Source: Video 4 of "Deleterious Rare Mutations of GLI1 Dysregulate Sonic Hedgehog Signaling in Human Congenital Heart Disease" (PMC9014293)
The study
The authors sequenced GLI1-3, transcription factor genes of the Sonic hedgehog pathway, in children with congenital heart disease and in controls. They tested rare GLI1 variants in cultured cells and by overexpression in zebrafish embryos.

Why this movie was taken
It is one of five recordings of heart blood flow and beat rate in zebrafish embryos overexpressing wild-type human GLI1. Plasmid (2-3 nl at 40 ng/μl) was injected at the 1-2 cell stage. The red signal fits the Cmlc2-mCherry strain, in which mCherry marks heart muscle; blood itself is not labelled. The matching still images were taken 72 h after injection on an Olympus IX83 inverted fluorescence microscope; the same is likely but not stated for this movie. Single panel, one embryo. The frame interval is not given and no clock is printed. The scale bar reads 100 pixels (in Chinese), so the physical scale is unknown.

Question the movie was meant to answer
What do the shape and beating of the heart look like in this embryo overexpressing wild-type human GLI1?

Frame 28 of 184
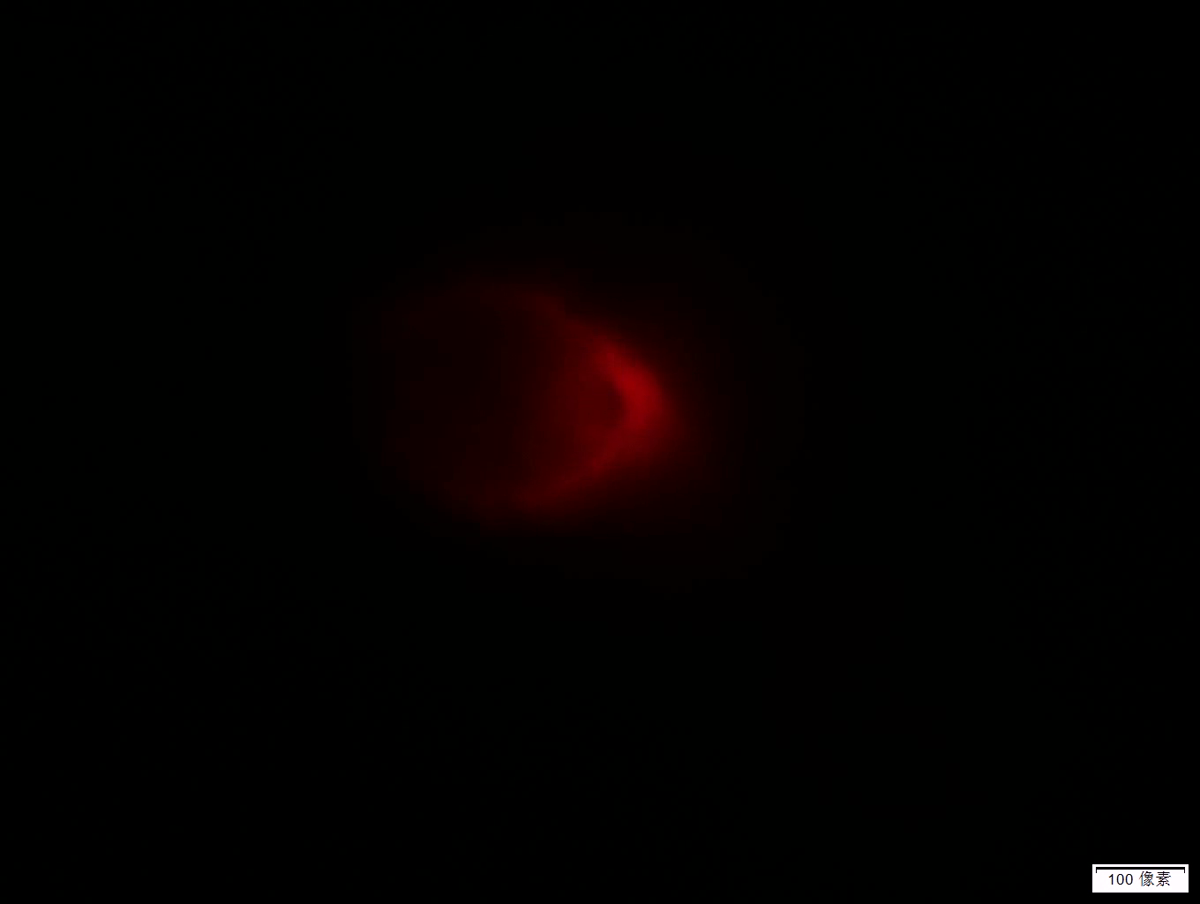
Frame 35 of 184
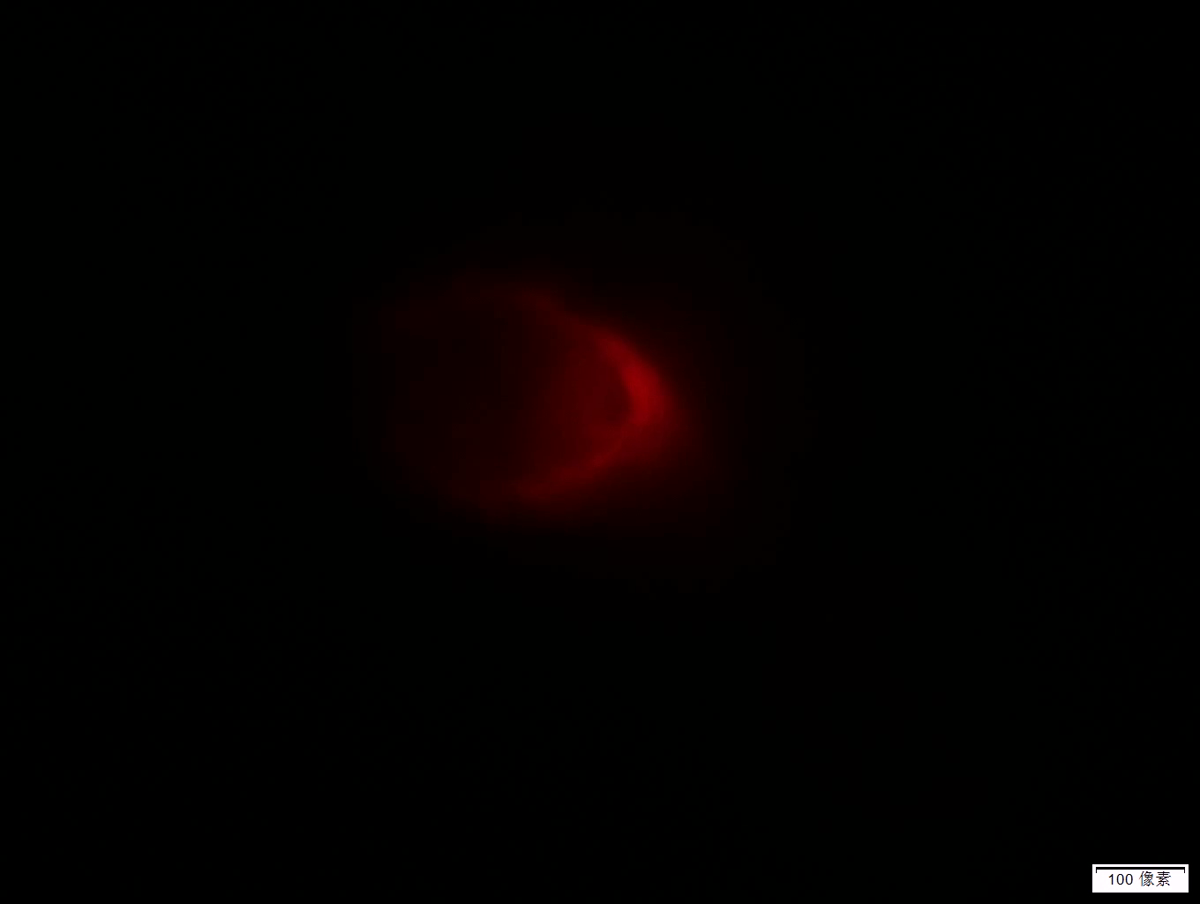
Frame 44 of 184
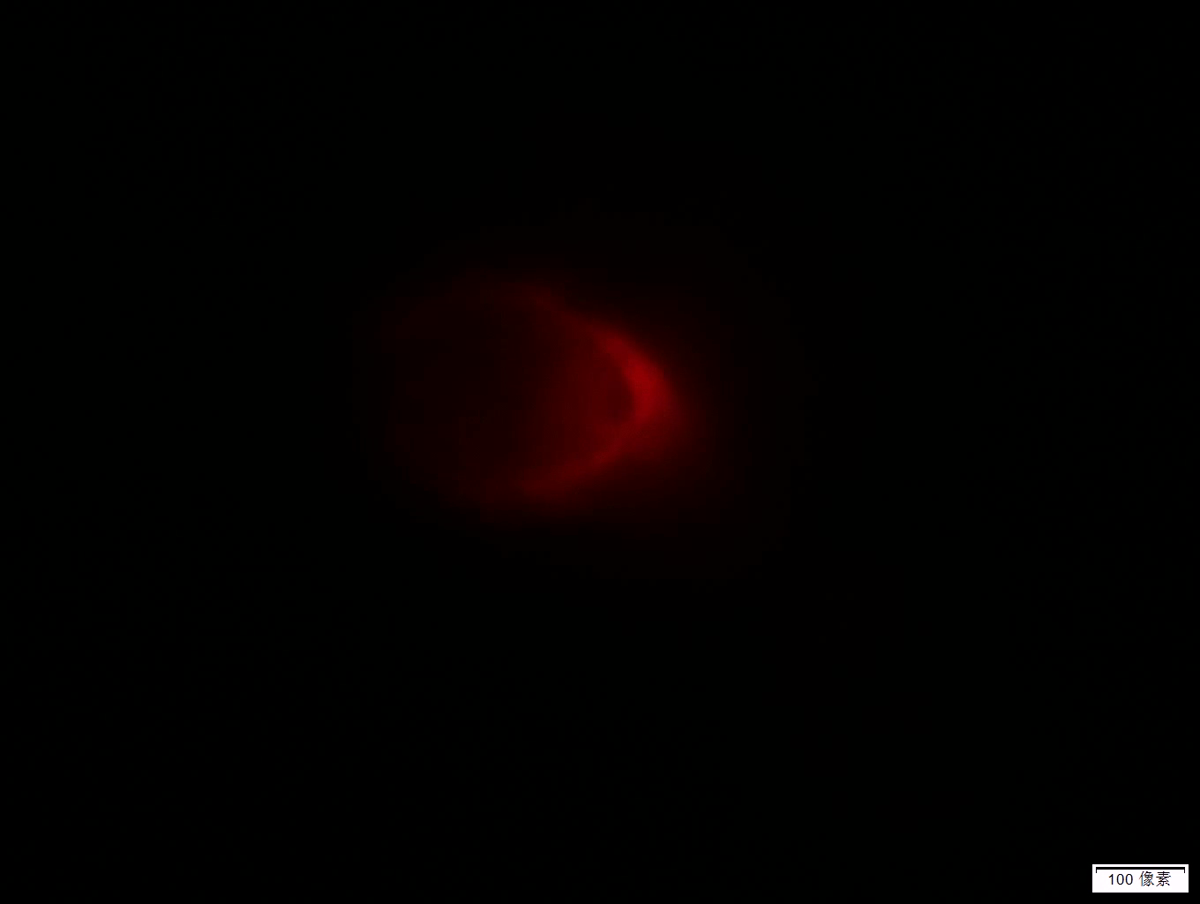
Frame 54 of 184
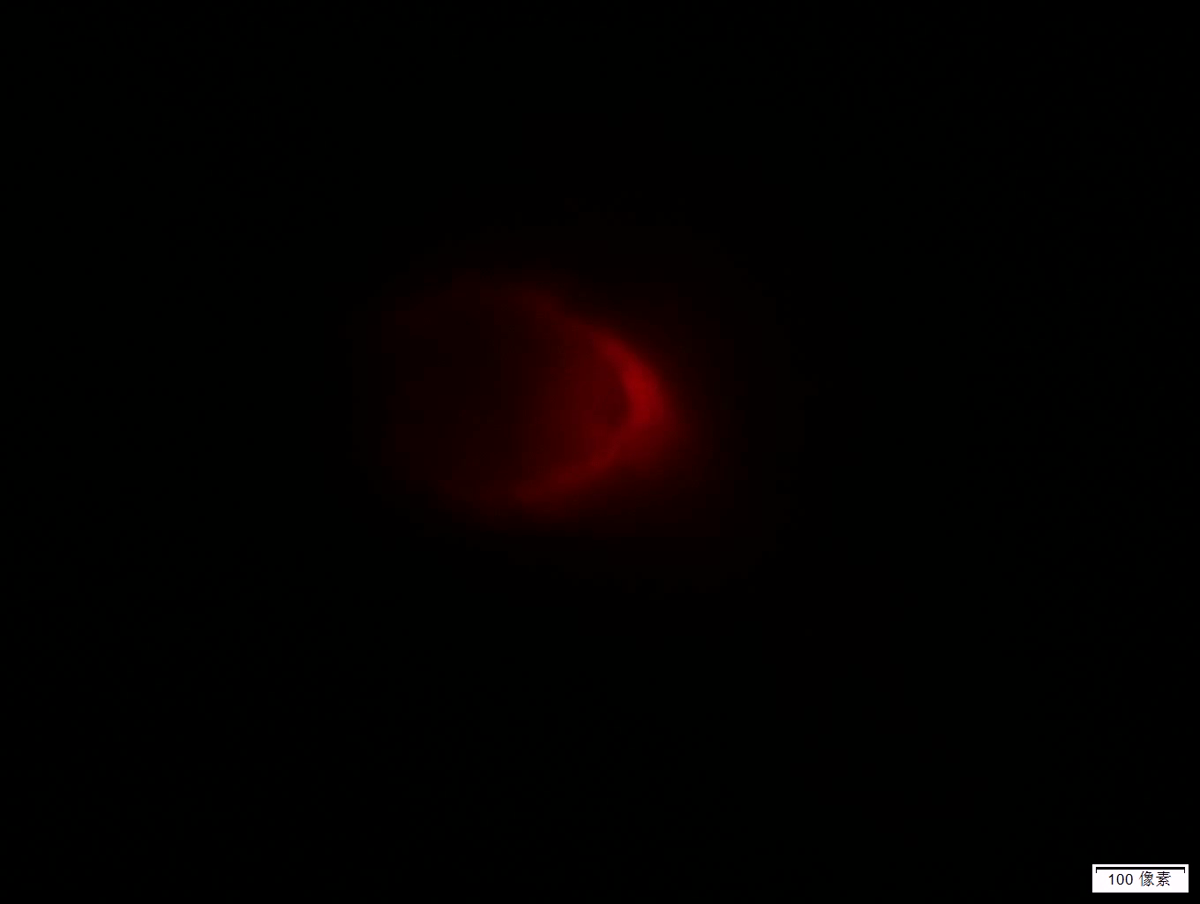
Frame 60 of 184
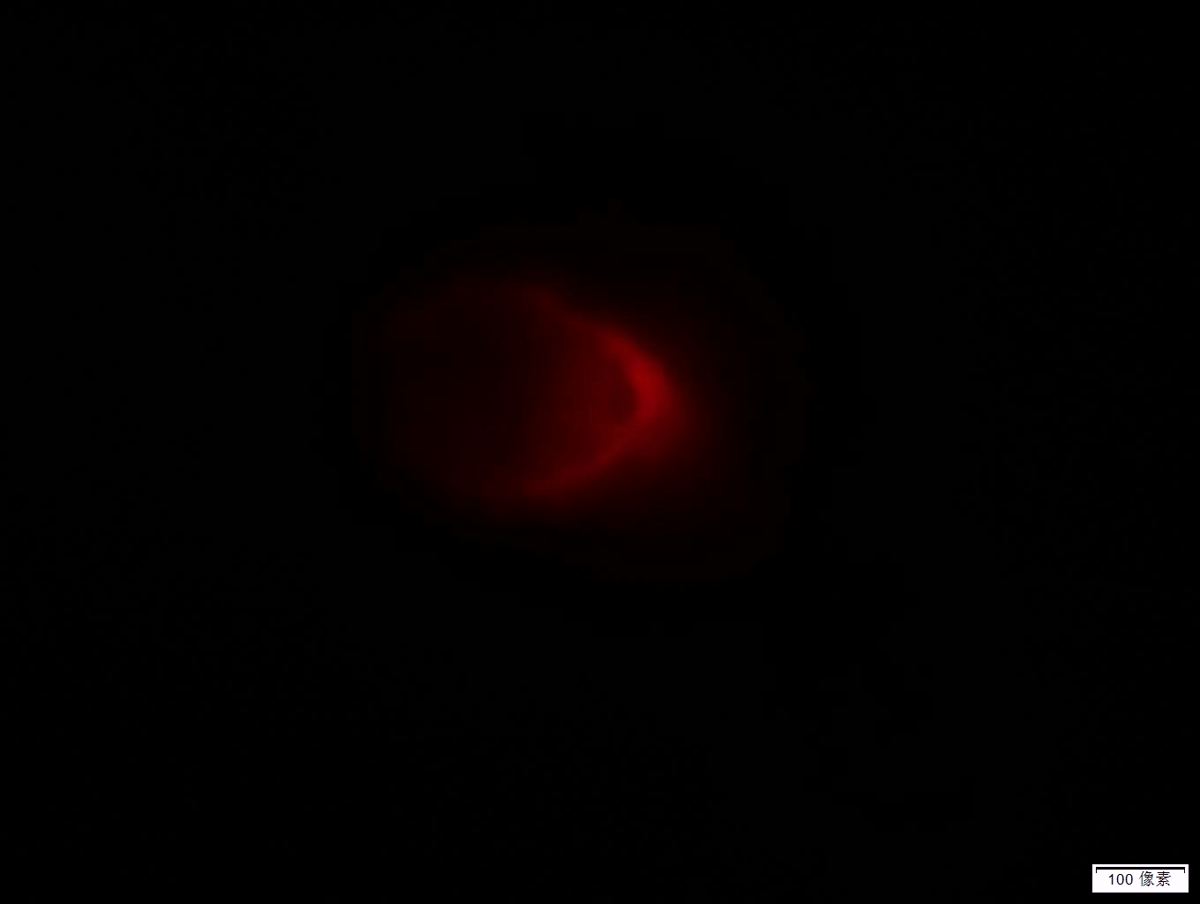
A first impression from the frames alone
The cap pulls in and thickens one frame before it is thrown outward. Seen: at frames 28, 58 and 89 the stronger arm shifts inward and straightens and its band broadens while the sac hardly moves. One frame later the cap is carried out and the sac narrows. Smaller versions are noted at frames 118 and 149. Known: the atrium should lead. Inference: this may be the only visible ventricular shortening. If so, it comes just before the atrial squeeze, as with activation starting in the canal or ventricle. A first atrial tug, a tilt through focus, or swapped chamber identity could look the same.

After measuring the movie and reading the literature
Heart tip dips inward before being thrown outward
In one abnormal zebrafish heart the bright end of the wall moved inward for a frame before 5 of 12 beats, strongly in 3, and was then thrown outward, but the film is too slow and the chambers too unclear to say that the ventricle fires before the atrium.

What would settle the claim, excitation mapping or chamber markers at high speed, cannot be done on these files. The movement, however, is real.

Before 3 of 12 beats (frames 28, 58, 89) the stronger arm of the bright cap lies 11-14 px further into the lumen than at rest, where its scatter is 0.9 px, and its band is wider than in any quiet frame. Two further beats (10-11, 149) show a weaker pull-in without clear thickening; 118 is within the quiet range. The event is regional: arm and apex move, the corner and lower arm hardly do, and it is not a blend of the neighbouring frames. The sac does not consistently narrow until the next frame, when the apex is thrown outward about 20 px. The sac's slight fullness beforehand is no support for local contraction, since it also precedes beats with no pull-in.

About two of every ten frames are repeats in all five movies. With a beat every 15.1 frames, alternate beats collide with holds. The pull-in appears in 4 of 5 clean beats and 1 of 7 affected ones (p=0.07, split chosen afterwards). Missing events and weak throws at 74, 104 and 134 may be sampling; this is not proved.

Comparison hearts show two other patterns. In S5 the junction moves toward the dim chamber, then away, in 8 of 8 beats, and that chamber is narrower in the same or an earlier frame. In S3 the junction goes toward the dim chamber in 9 of 9 beats, with its far rim pulled in in 8. That is ordinary atrium-first order, with the polarity of the S4 cap but with narrowing that S4 lacks. In S2, 0 of 20 beats has an inward arm before narrowing. So the S4 sequence is found in one embryo and 0 of 4 other movies, one of which (S1) is too undersampled to test.

I rank early regional shortening or folding of the bright end at 35%, an ordinary atrial tug in an awkward view at 30%, tilt through focus at 25%, and true ventricle- or canal-first activation at 8%. The last cannot be argued from this film: no second chamber is visible, and Figure 5C writes V at the sac and A beyond the cap, opposite to what that reading needs.

The paper reports only abnormal flow and beat rate, with no wall timing. Canal automaticity and disordered excitation are known in zebrafish. What is new is a two-step wall motion in one heart, of unknown cause, with no shown link to GLI1.

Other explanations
1) Ordinary atrium-first beat: pull-in is the first atrial tug, throw is an out-of-focus ventricle drawing the junction away. About 30%. For: same polarity (toward the dim chamber first) in S5, 8 of 8 beats, and S3, 9 of 9. Against: there the dim chamber narrows or its rim comes in with or before the tug (8 of 8; 8 of 9), while in S4 the sac shows no consistent narrowing at the pull-in and clear narrowing with the throw. In S5 the narrowing is sometimes only 2 px, so a similar small narrowing in S4 could be missed.
2) Tilt or rotation through focus, no shortening. About 25%. For: total red rises about 1% in these frames; wide-field, one plane; band broadens with no sharper edge. Against: corner and lower arm barely move; peak rises.
3) Reversed order, ventricle or canal before atrium (the first reader's reading). About 8%. For: sac narrows after the brighter end moves. Against: S3 and S5 look atrium-first; no second chamber visible in S4; the paper writes V at the sac and A in the dark beyond the cap, the opposite of what this reading needs.
4) Repeated frames, blending or drift. About 2%: pull-in frames 28, 58, 89 and 149 are not repeats, blending fails, drift is excluded by the still corner. Small whole-heart shifts do occur near 73 and 97-103.

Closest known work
Nearest, PMC8558220 (opened, passages): zebrafish atrioventricular canal as secondary pacemaker; control atria activate from sinus to canal; Isl1 morphants show disperse, poorly coordinated atrial excitation; it cites that isolating the ventricle makes the AV region the origin. Same: out-of-order or canal-led activation is possible in fish hearts. Differs: excitation mapped directly, other gene, no inward-then-outward wall motion. Left as new: only the two-step motion itself in one embryo.
PMC9014293 (opened): source, same embryo, no timing.
PMC2773122 (opened, passages): reversing AV flow and heart rate; flow, not wall order.
PMC10185342 (opened, passages): normal order sinus, atrium, canal, ventricle; nr2f1a mutants; no such motion in passages read.
PMC12643975 (opened, passages): optical pacing of zebrafish heart regions; imposed pacing.
PMC4335124 (search abstract only): slow-heart mutant with normal AV conduction.
Eight searches found no report of GLI1 overexpression and activation order.

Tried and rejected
A trailing-baseline null was contaminated by previous beats (SD 3.3-3.5 px) and replaced by absolute levels away from beats. Sac bulging as support was dropped: it also precedes beats without a pull-in. Blending of neighbouring frames was tested and fails for the five pull-ins but fits 119 better. Refocusing to a sharper edge was not seen, but tilt remains. Sac area and left margin were too noisy. Block matching goes in about 2-px steps. The alternation of weak and strong beats was not accepted as biology because of the holds. S1 could not be resolved in time.

